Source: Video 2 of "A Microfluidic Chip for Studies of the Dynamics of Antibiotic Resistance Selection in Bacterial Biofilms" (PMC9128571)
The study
The authors build a PDMS-on-glass chip (Brimor) with two growth chambers, each joined to an inlet and an outlet channel set at 45°, to study Escherichia coli MG1655 and antibiotic resistance selection by live confocal imaging.

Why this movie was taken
It is cited with time-lapse imaging of fluorescent bacteria in the chip. Cells were spun into the chambers, then fed LB at 5 µL/min at room temperature. Strains constitutively express cyan (CFP) or orange (OFP) fluorescent protein, overlaid on grey transmitted light; display colours are not stated. In the matching figure, the top chamber holds ciprofloxacin-resistant OFP plus susceptible CFP cells and the bottom holds susceptible CFP plus OFP cells, with or without ciprofloxacin (0.16 mg/L); whether this applies here is unsure. Left: both chambers; right: chip photograph showing the imaged area. Similar experiments were imaged every 20 min for 16 h; timing here is unsure. Scale bar 500 µm.

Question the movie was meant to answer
How do the amount and location of each fluorescent strain in the two chambers change over time, if at all?

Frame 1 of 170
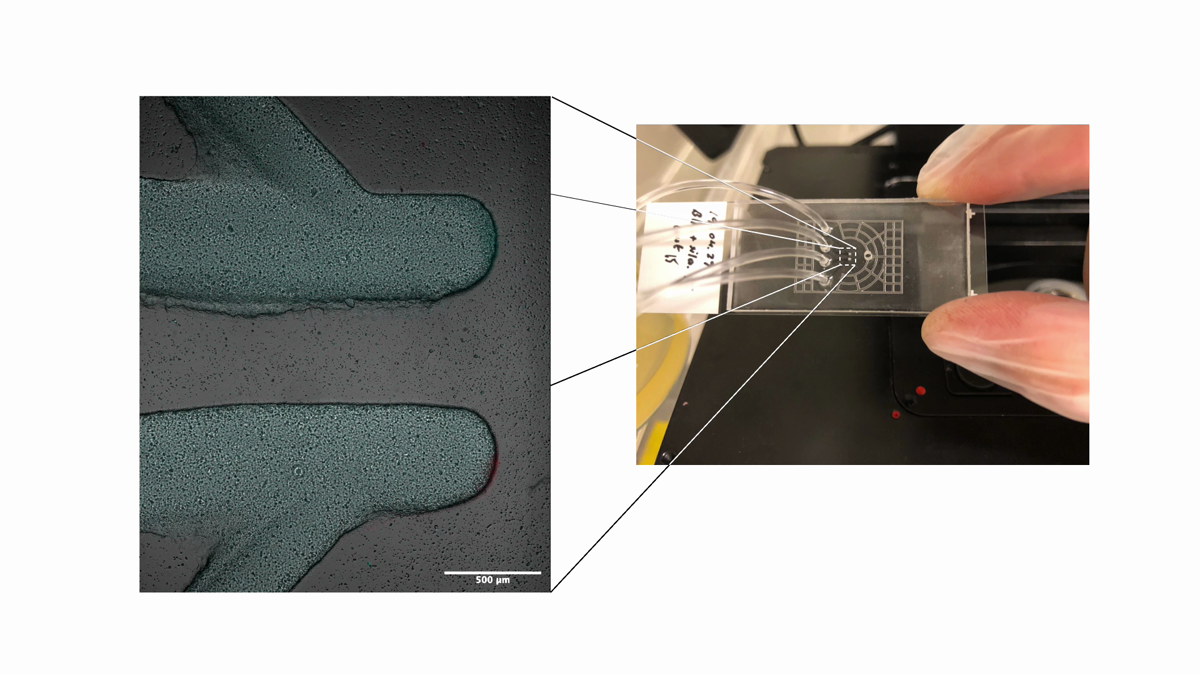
Two populations of E. coli MG1655, one making CFP and the other OFP, have been seeded into two separate chambers, where they can divide, attach to the walls and build biofilm while LB flows past. Both reporters are constitutive, so each signal reports how much of a strain is present and where, rather than a change in gene regulation. Each chamber is a blind-ended pocket beyond its channel junction, so flow is probably weak at the tip: cells there are sheltered from washout and fed largely by diffusion. If ciprofloxacin is present, which is unsure here, it would block DNA gyrase and topoisomerase IV and favour the resistant strain; without it, growth rate, founder number and position should decide who expands.

At the start, biomass is sparse and confined to the blind ends, as expected after spinning the cells in. A thin band, probably CFP cells, lines the end wall of the upper chamber, and a thin crescent of the other strain, probably OFP, lines the lower one. Neither yet forms a thick biofilm. The even, weak CFP-channel haze filling both chambers and channels is more likely LB autofluorescence than cells, so a minority strain could be hidden beneath it.

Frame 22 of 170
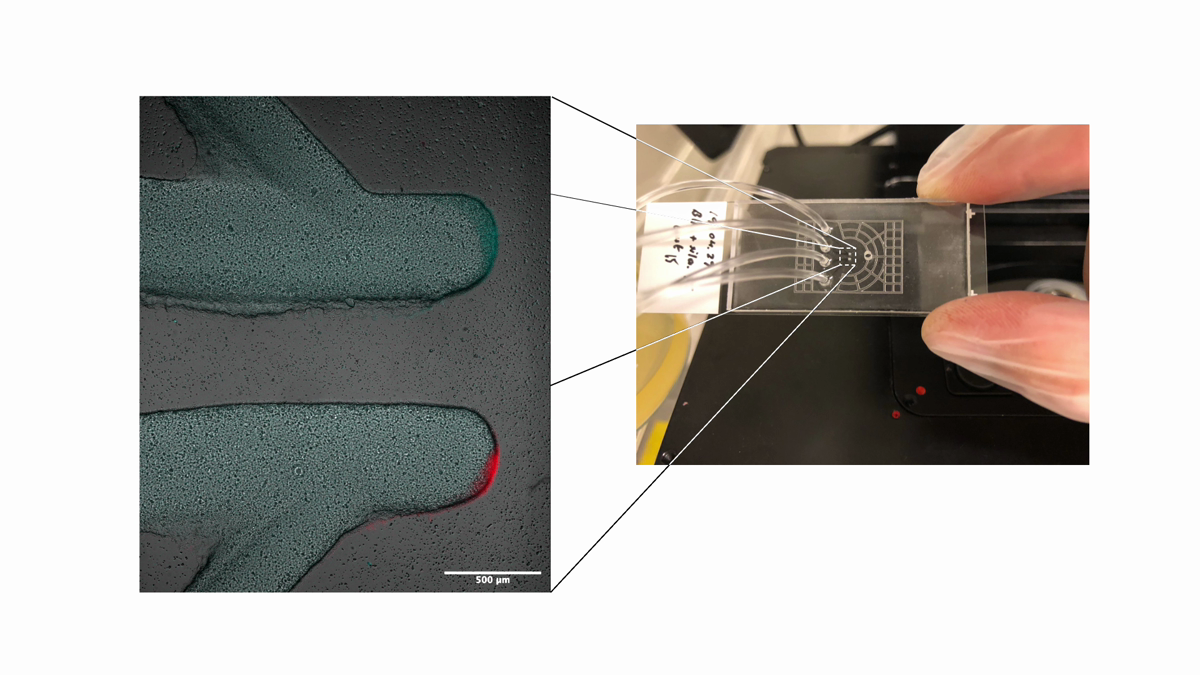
Both populations are now growing in place at the sheltered blind ends. In the lower chamber the OFP crescent brightens slowly at first, then clearly from about frame 15, and thickens inward from the wall. The CFP band in the upper chamber lags, becoming distinct only around frames 19-22. A slow start followed by a steepening rise fits lag and then exponential division of the spun-down founders. Fluorescent protein maturation could add to the brightening, but the inward spread suggests added biomass.

OFP cells also form a thin line along the lower side wall toward the channel junction. They probably descend from cells seeded there or shed from the tip, and no front is seen travelling along the wall.

The CFP strain's rise shows that it is not fully arrested in the upper chamber, whatever the drug condition. The weaker CFP signal does not prove fewer cells, because the two proteins differ in brightness and CFP sits on background haze.

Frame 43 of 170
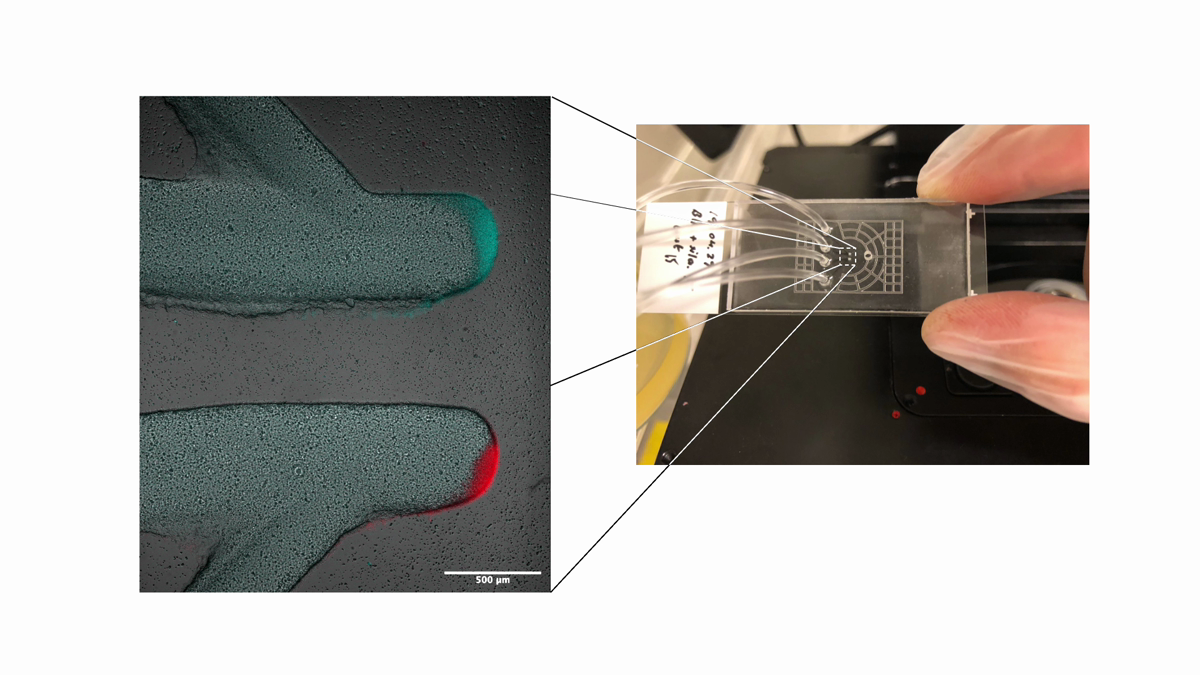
The CFP population has now entered rapid expansion and is catching up with OFP. Its faint lining along the upper chamber's end wall becomes a bright band with a clearer inner edge, most obviously from about frame 36, and cells reach around the upper corner. Dividing cells probably pack against the wall and push the edge toward the medium, where nutrients should be richest. The delay could reflect fewer founders, slower growth or detection above the haze. Continued gain argues against strong growth inhibition, although ciprofloxacin-treated cells can elongate and keep making fluorescent protein for a while.

The OFP crescent thickens more steadily, and its wall line strengthens nearest the tip. It stays on the lower part of the end wall, so founder placement and little remixing probably still set its shape.

CFP patches also appear in the ragged lower edge of the upper chamber, where crevices may shelter cells from flow. The open channels show no comparable accumulation, and no second strain is evident in either chamber.

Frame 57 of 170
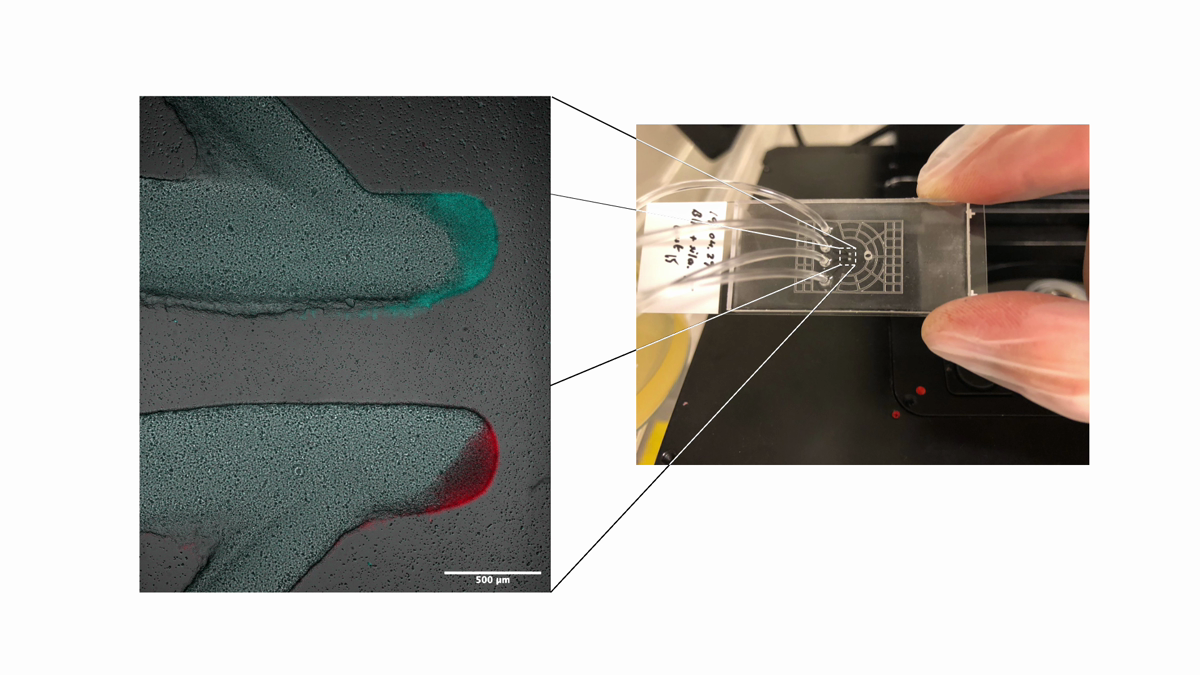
Both strains have moved from lining the walls to filling the blind ends, as continued division pushes dense biomass toward the medium. The OFP crescent becomes a wedge with a slanting front from the upper end wall to the lower side wall. The CFP band deepens, mainly along the upper side wall, and its patches in the lower crevices join up. Its concave front suggests expansion is favoured, or better retained, along the walls.

The OFP wedge grows while its interior dims, leaving a brighter rim against the wall, although the rim too has lost about a third of its peak signal. Dense cells probably scatter transmitted light, but oxygen may also matter: in E. coli biofilms under flow, GFP and mCherry fluorescence falls behind biomass as oxygen runs short [PMC6037777]. Gas-permeable PDMS could supply the rim while respiration depletes the interior. Rapid division diluting slowly maturing OFP, or looser packing, could look similar, so dimming need not mean death. CFP along its end wall dims less, by about a fifth. A red fluorescent protein also stalled sooner than GFP in that work, so the two reporters here may differ in oxygen need.

The haze also fades inside the OFP wedge, supporting displaced medium as its source and giving no sign of abundant CFP cells there.

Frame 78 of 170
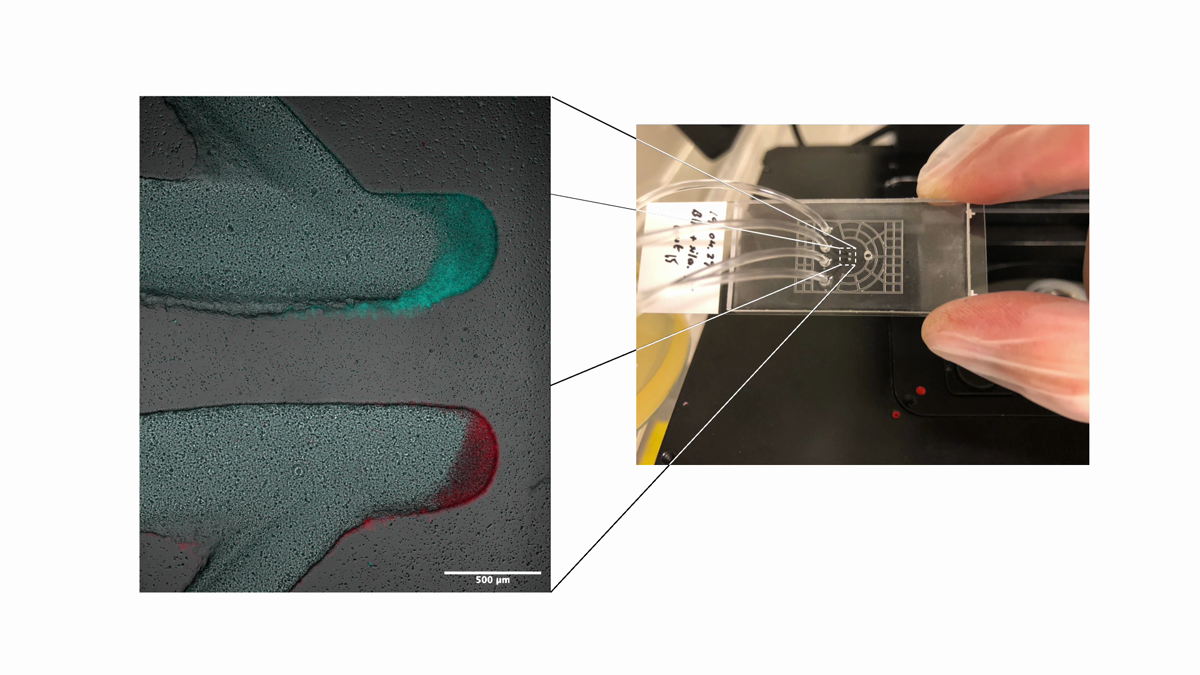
Both populations are shifting from simple filling to rearrangement within the blind ends, where division is probably increasingly balanced by limited supply and loss of cells at the front. OFP cells fill the upper corner while the wedge's toe on the lower wall stalls and then pulls back by roughly 50 µm, so the slanting front becomes nearly straight across the chamber. CFP cells advance about 120 µm toward the lower wall but only about 60 µm mid-chamber. In both chambers the gain lies opposite the angled channel, so flow near the junction may trim or displace biomass on its side.

The CFP band dims further along the end and upper walls but stays bright toward the medium on its lower side. Better-fed cells at that front may sustain expression, but thicker or newly packed biomass could look the same. The OFP wall rim also keeps weakening, to about half its peak, so oxygen through PDMS alone does not explain its signal; bleaching could contribute. A small OFP patch brightens near the channel junction, suggesting retained cells.

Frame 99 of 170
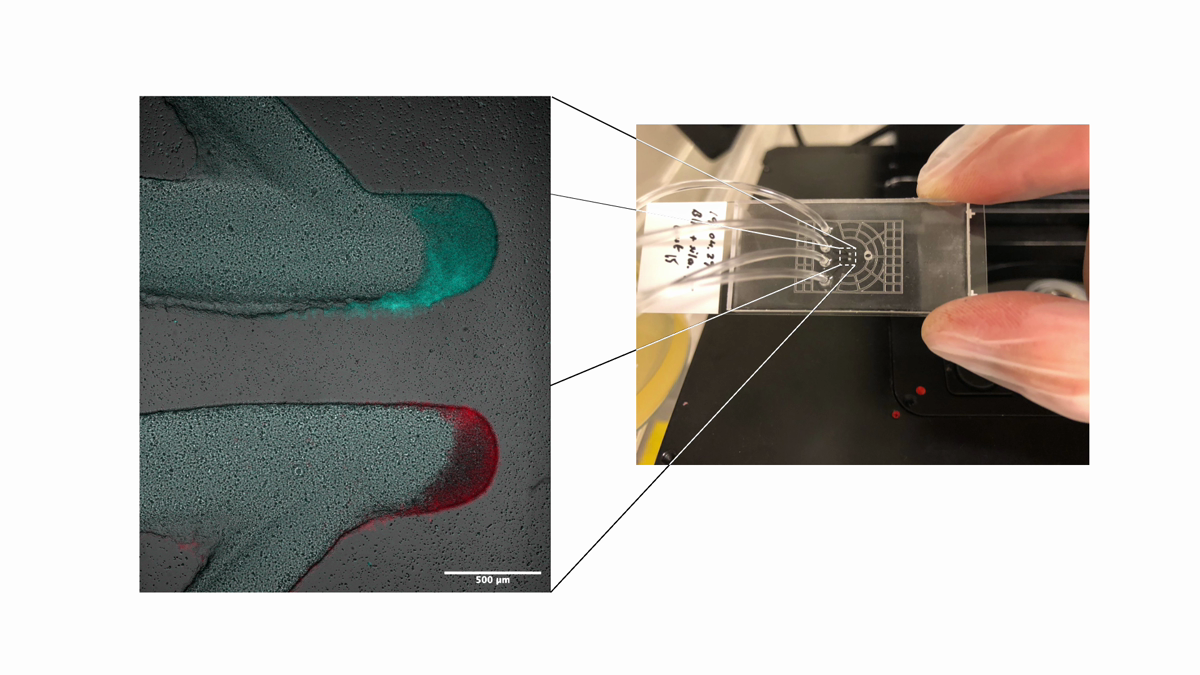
Both populations are still advancing into the medium, CFP faster than OFP. CFP cells gain roughly 80-120 µm through the middle and upper part of their chamber, although a grainy, weakly fluorescent gap remains beside the upper wall. OFP cells gain only about 45 µm mid-chamber but about 100 µm along the upper wall, so their front becomes concave. On the lower wall the OFP toe moves forward and back from one image to the next, which suggests growth and loss in turn and weakens my earlier idea of steady trimming on the junction side. Slower flow and surface attachment could help wall cells stay.

The OFP signal brightens several-fold in the upper corner, where biomass is newly packed, while the end-wall rim hardly changes and the core goes on losing transmitted light. New cells still become fluorescent near the PDMS, so bleaching alone does not set the pattern; cell density could contribute.

CFP cells stay brightest at the lower-wall front, while end-wall biomass stays dimmer. Their farther crevice patches grow until about frame 90 and are lost by frame 91, too quickly for gradual dimming, so a clump was probably swept away. The OFP patch near the junction brightens to frame 95 and then drops by about a quarter at frame 96, perhaps also through partial loss. Neither chamber shows a clear second strain.

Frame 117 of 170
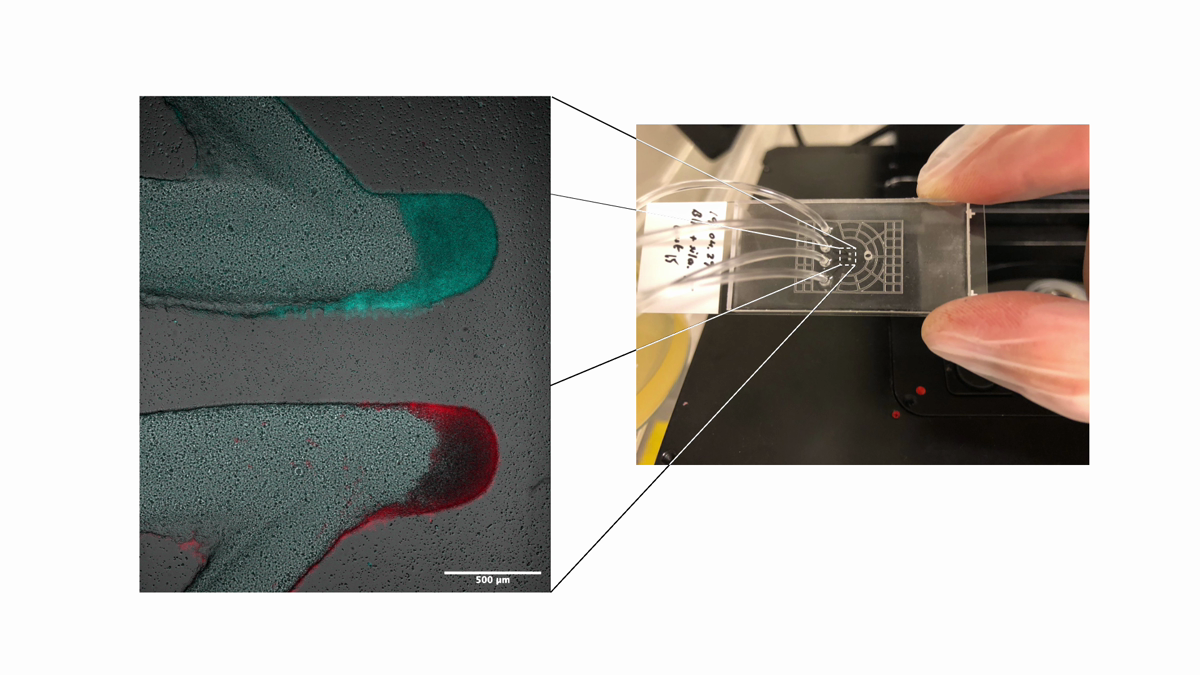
OFP cells are now colonising the open part of their chamber as well as enlarging the packed biomass at its tip. Small OFP spots become visible from about frame 100 and brighten while holding their positions, so they are probably surface-attached microcolonies from earlier seeding or shed cells, rather than cells drifting past. The patch near the channel junction recovers after its drop and nearly doubles in brightness, so cells there were not all lost.

The central OFP front advances faster than before, by roughly 90 µm, and partly fills its concavity, while the wall lining also extends. Growth there probably outpaces loss. The dark core widens behind a rim that keeps its brightness, which still fits limited oxygen or nutrients in dense biomass.

CFP cells fill the grainy gap in the upper corner and advance along that wall, while crevice patches lost earlier reappear and reach farther along the lower side. The bright lower front evens out with the rest, perhaps as its cells slow or repack. No second strain is evident in either tip.

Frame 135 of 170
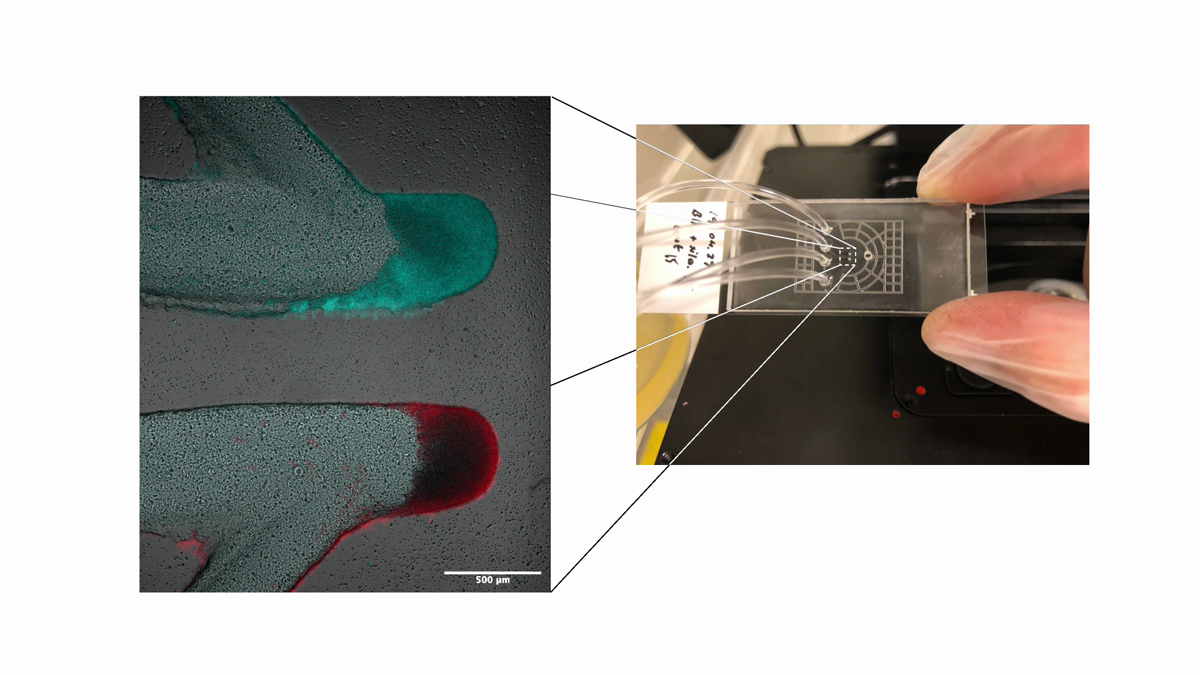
Both populations now form dense plugs across the blind ends, each with a dim interior and a brighter wall zone. CFP cells develop a distinct dim core by about frame 126, behind the upper and central front, while biomass at the end wall and especially the lower wall stays brighter. Seeing this in both strains supports a shared cause, such as limited oxygen or nutrients inside packed biomass; light loss through dense cells remains possible.

OFP biomass drops back about 65 µm in the lower half of its front at frame 122, probably through detachment, then regrows there, so the front straightens and moves on. As the core darkens further, the end-wall rim brightens by nearly half, still consistent with oxygen entering through PDMS.

CFP cells extend along the upper wall to the junction corner by frame 132. By frame 135 that tip has pulled back about 100 µm and the lower leading edge about 40 µm, probably through detachment where flow is stronger. The lower front is still well ahead of where it began and bright, so the evening-out I described was temporary. The attached OFP spots hold position and cover roughly twice as much area, so they are growing colonies, though still minor beside the plug.

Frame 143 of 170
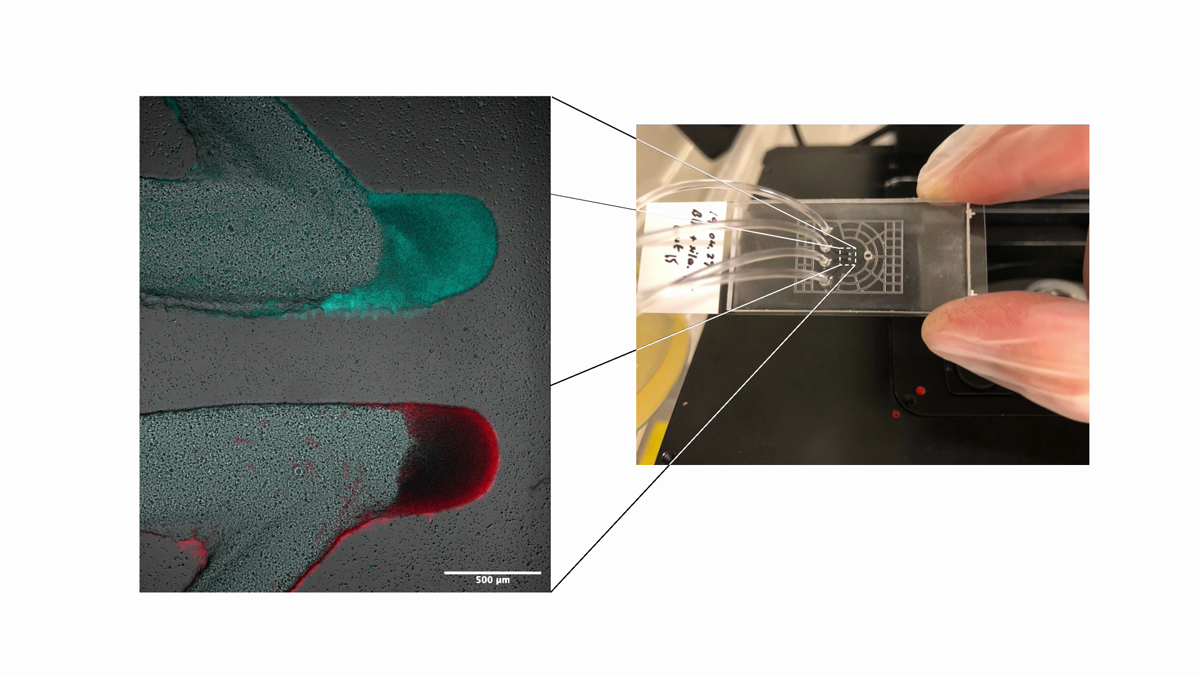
The CFP plug is now reorganising as well as growing. Its front advances about 60-70 µm in the upper half and middle and straightens, and cells again reach the junction corner along the upper wall, so the earlier pullback there was brief. Along the lower wall, the bright leading patches regrow by frame 139 but are largely gone by frame 143, leaving a blunt end farther back. Such a loss between consecutive images suggests a clump detached under flow, rather than gradual dimming.

A bright CFP zone near the mid-front shifts toward the upper wall and becomes a streak within the plug, with dimmer biomass ahead of it, splitting up the dim core. Growth pressure probably displaces packed cells here, although local gain of fluorescence could look similar. Oxygen or nutrient gradients alone therefore don't explain the CFP pattern.

OFP cells advance at least as fast, by about 40-80 µm, most in the lower half, where the front bulges. Their core stays dark while the rim brightens by about a quarter. The scattered OFP spots hold position and spread over about two-thirds more area, so attached cells are still dividing.

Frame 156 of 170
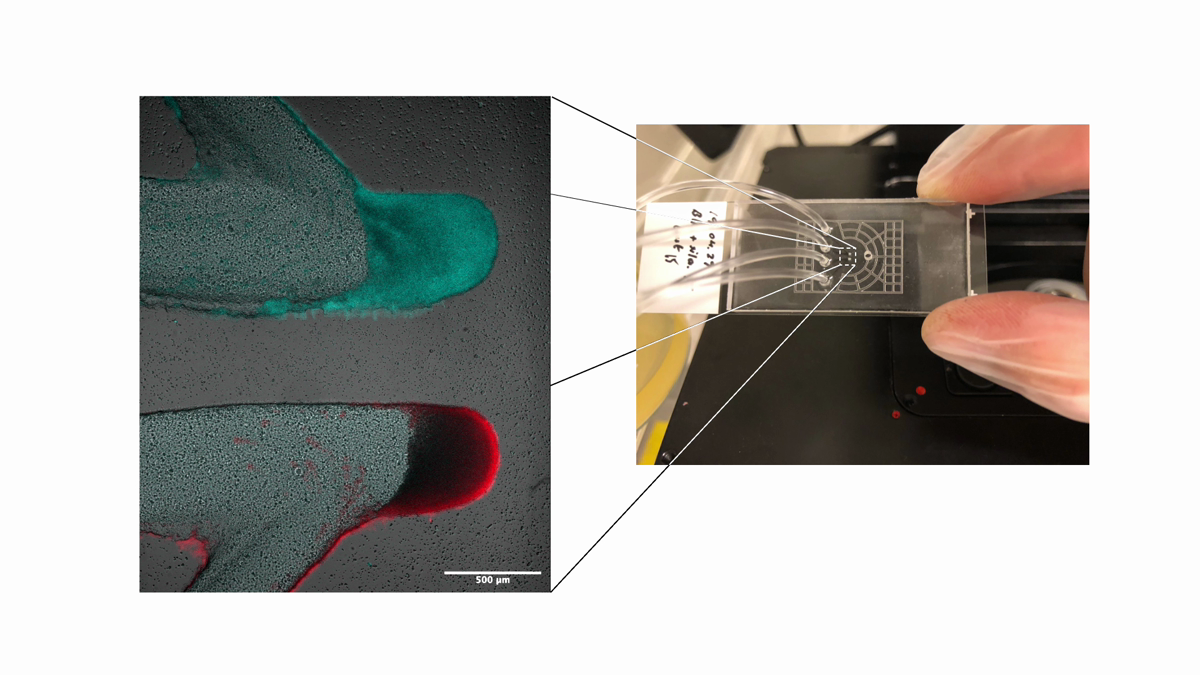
The two plugs now diverge: CFP cells keep gaining ground while OFP growth at the front is roughly offset by loss. The CFP front advances about 70-90 µm, spread through the interval, and its cells extend past the junction corner along the channel wall. They also fill the angle above the lower wall, and a rounded CFP patch in the crevices farther along brightens, so sheltered colonies persist there. Faint CFP flecks increase in the open part of the chamber, probably sparse attached cells.

The bright CFP streak breaks into thin strands, and the lower leading edge fades. The CFP plug brightens over much of its depth, but a dim zone persists behind the upper front, between the strands. CFP dimming therefore sits nearer the medium than the OFP core does, which weakens my claim that both strains share one simple gradient.

OFP cells advance to frame 151, then lose about 25-55 µm across the front by frame 152, leaving a smoother, slightly concave edge, and recover slightly mid-front. A loss this broad between consecutive images is more like a strip detaching under flow than slow erosion. Their rim brightens by a third while the core stays dark, and the attached spots hold position and enlarge.

